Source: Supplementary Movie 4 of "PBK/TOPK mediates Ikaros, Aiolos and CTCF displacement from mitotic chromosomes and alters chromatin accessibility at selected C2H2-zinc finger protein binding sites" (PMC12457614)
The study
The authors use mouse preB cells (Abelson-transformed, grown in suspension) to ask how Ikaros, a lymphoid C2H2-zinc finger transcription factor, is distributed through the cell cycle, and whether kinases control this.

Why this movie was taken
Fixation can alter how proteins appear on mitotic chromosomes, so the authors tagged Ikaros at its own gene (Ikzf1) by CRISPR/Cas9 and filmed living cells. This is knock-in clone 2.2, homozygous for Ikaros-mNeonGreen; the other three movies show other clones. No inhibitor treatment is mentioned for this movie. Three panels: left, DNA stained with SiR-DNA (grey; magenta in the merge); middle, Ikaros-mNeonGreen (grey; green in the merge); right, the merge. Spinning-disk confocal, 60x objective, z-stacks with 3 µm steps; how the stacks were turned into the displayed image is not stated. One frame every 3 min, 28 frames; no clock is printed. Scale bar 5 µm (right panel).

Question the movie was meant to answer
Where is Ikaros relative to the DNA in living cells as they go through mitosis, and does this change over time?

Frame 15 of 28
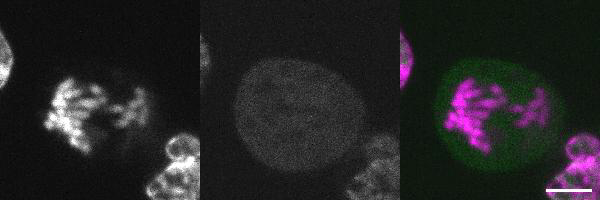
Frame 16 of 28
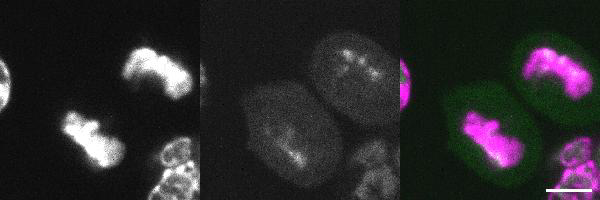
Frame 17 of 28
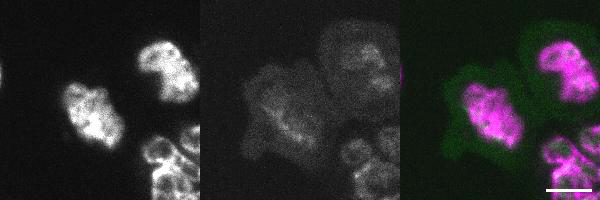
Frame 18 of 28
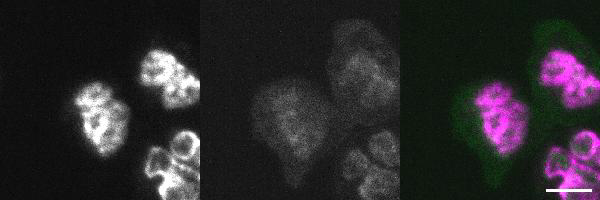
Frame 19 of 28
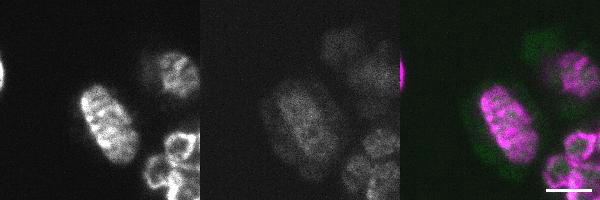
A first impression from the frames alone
Ikaros returns first as a poleward row or thin line on still-compact chromosomes. Frames: Ikaros is not enriched on the separating chromosomes at frame 15. One frame later it forms a row of separate spots on one bar and a thin streak on the other, while much Ikaros still fills both cytoplasms. A streak persists at frame 17. Known: mouse centromeres lead toward the poles, and Ikaros can bind satellite repeats. Inference: the first high-affinity sites to reopen may be pericentromeric. The linear shape also suggests another site, the spindle-facing 'core' surface of telophase chromatin where some envelope proteins first gather. Either way, this chromatin retargeting appears to precede bulk import.

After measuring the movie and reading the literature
Ikaros returns to near-centromere DNA as division ends
As mouse preB cells finish dividing, the DNA-binding protein Ikaros reappears as spots or a thin line on each still-compact chromosome mass, usually toward the outer side, which the authors' own figure shows and their text describes as rebinding next to the centromeres.

What cannot be tested comes first. None of the four movies carries a marker for centromeres or for the envelope 'core', and none reports nuclear import. Which sites Ikaros binds, why, and whether it does so before import are therefore inferences.

What is seen is clear. At frame 15 the separating chromosomes carry no extra Ikaros. Three minutes later spots mark one chromosome mass and a streak the other, with 99th percentiles 5.6 and 5.2 times the cytoplasm, well above cytoplasmic variation and with at most one clipped green pixel. The same step occurs in all four cells, one per clone: absent in the frame before, present on 8 of 8 masses in the first telophase frame. The signal leans toward the pole in 7 of 8 masses, whichever mask threshold or axis is used; the eighth, in Movie 3, leans toward its sister (0.37) and its partner only weakly to the pole (0.63).

The best explanation is rebinding to pericentromeric heterochromatin, which leads to the poles on mouse chromosomes. The paper's own experiments support it: inhibiting or deleting PBK gives the same centromeric pattern on metaphase chromosomes, before an envelope reforms. The core surface remains a weak rival. The brightest pixels lie deeper than average in 6 of 8 masses and about equal in 2, but the DNA panel is clipped and this test is weak.

The first reader's last step, that retargeting precedes import, is not shown. Cytoplasmic signal is steady in two cells but already lower in the other two when the spots appear.

The paper already reports the finding. It states that Ikaros re-associates with pericentric regions in anaphase and telophase, before G1, citing these movies. Figure 1c shows the line on the pole-facing side of each telophase mass while the cytoplasm is still labelled; Supplementary Figure 1c repeats it. The figure also shows spots in anaphase, whereas in 4 of 4 movie cells the preceding anaphase frame lacks them; 3-min sampling may explain this. Among earlier papers opened, PMC4359306 timed PBK inactivation and linker dephosphorylation.

Little is left as new. Contrast within the DNA falls over the next few minutes in 8 of 8 masses, but relative to cytoplasm the brightest pixels rise in some, and bleaching, decompaction, import and coarse sections are not excluded. The observation is real, the pericentromeric reading is the authors' own, and interest is low.

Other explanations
(1) Telophase 'core' surface (BAF/emerin): about 0.05. For: line-shaped, spindle-facing, right minute. Against: brightest pixels lie deeper than the average mask pixel in 6 of 8 masses and about equal in 2; separate spots, one mass on the sister side; metaphase pattern with PBK inhibited. The depth test is weak because clipped, blurred DNA inflates the mask. No marker. (2) Bleed-through, noise or display: about 0.01; green is absent over the DNA one frame earlier in 4 of 4 cells. (3) Import producing the first spots: about 0.04. For: cytoplasmic signal does drop at the first spotted frame in 2 of 4 cells (Movie 1, 32/38 to 20/27; Movie 3, 39 to 28 grey levels). Against: no drop in the other 2 (main, about 25 to 23-25; Movie 2, 39/43 to 42). 'Before bulk import' is therefore not established. (4) Even coating cut by a thin section: under 0.02; median chromatin is far below the spots in the same section.

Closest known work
PMC12457614 (source, opened): same event, cells and pericentric reading; shown in Fig. 1c, poleward position not measured. PMC4359306 (opened by search passages): PBK/TOPK is the C2H2 linker kinase; loses phosphate at anaphase onset, linkers through telophase; cites Dovat 2002 on Ikaros; no Ikaros rebinding in the passages seen. PMC11926407 (opened by passages): emerin/LBR core and noncore regions in telophase, relevant to the rival only. PMC5337899 (abstract only): mitotic linker phosphorylation lowers CTCF DNA binding. Left as new: only a measured poleward position (7 of 8 masses) and a possible fading of contrast.

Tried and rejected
Noise, green saturation and bleed-through (rejected). Mask-threshold or axis choice creating the bias (rejected for first telophase frames). One-off section (rejected, 4 of 4 cells). Universal poleward bias (not upheld, 7 of 8 masses). 'Cytoplasm unchanged' as a general statement (withdrawn: it drops in 2 of 4 cells). 'Before bulk import' (untestable). Core surface (unlikely, no marker).

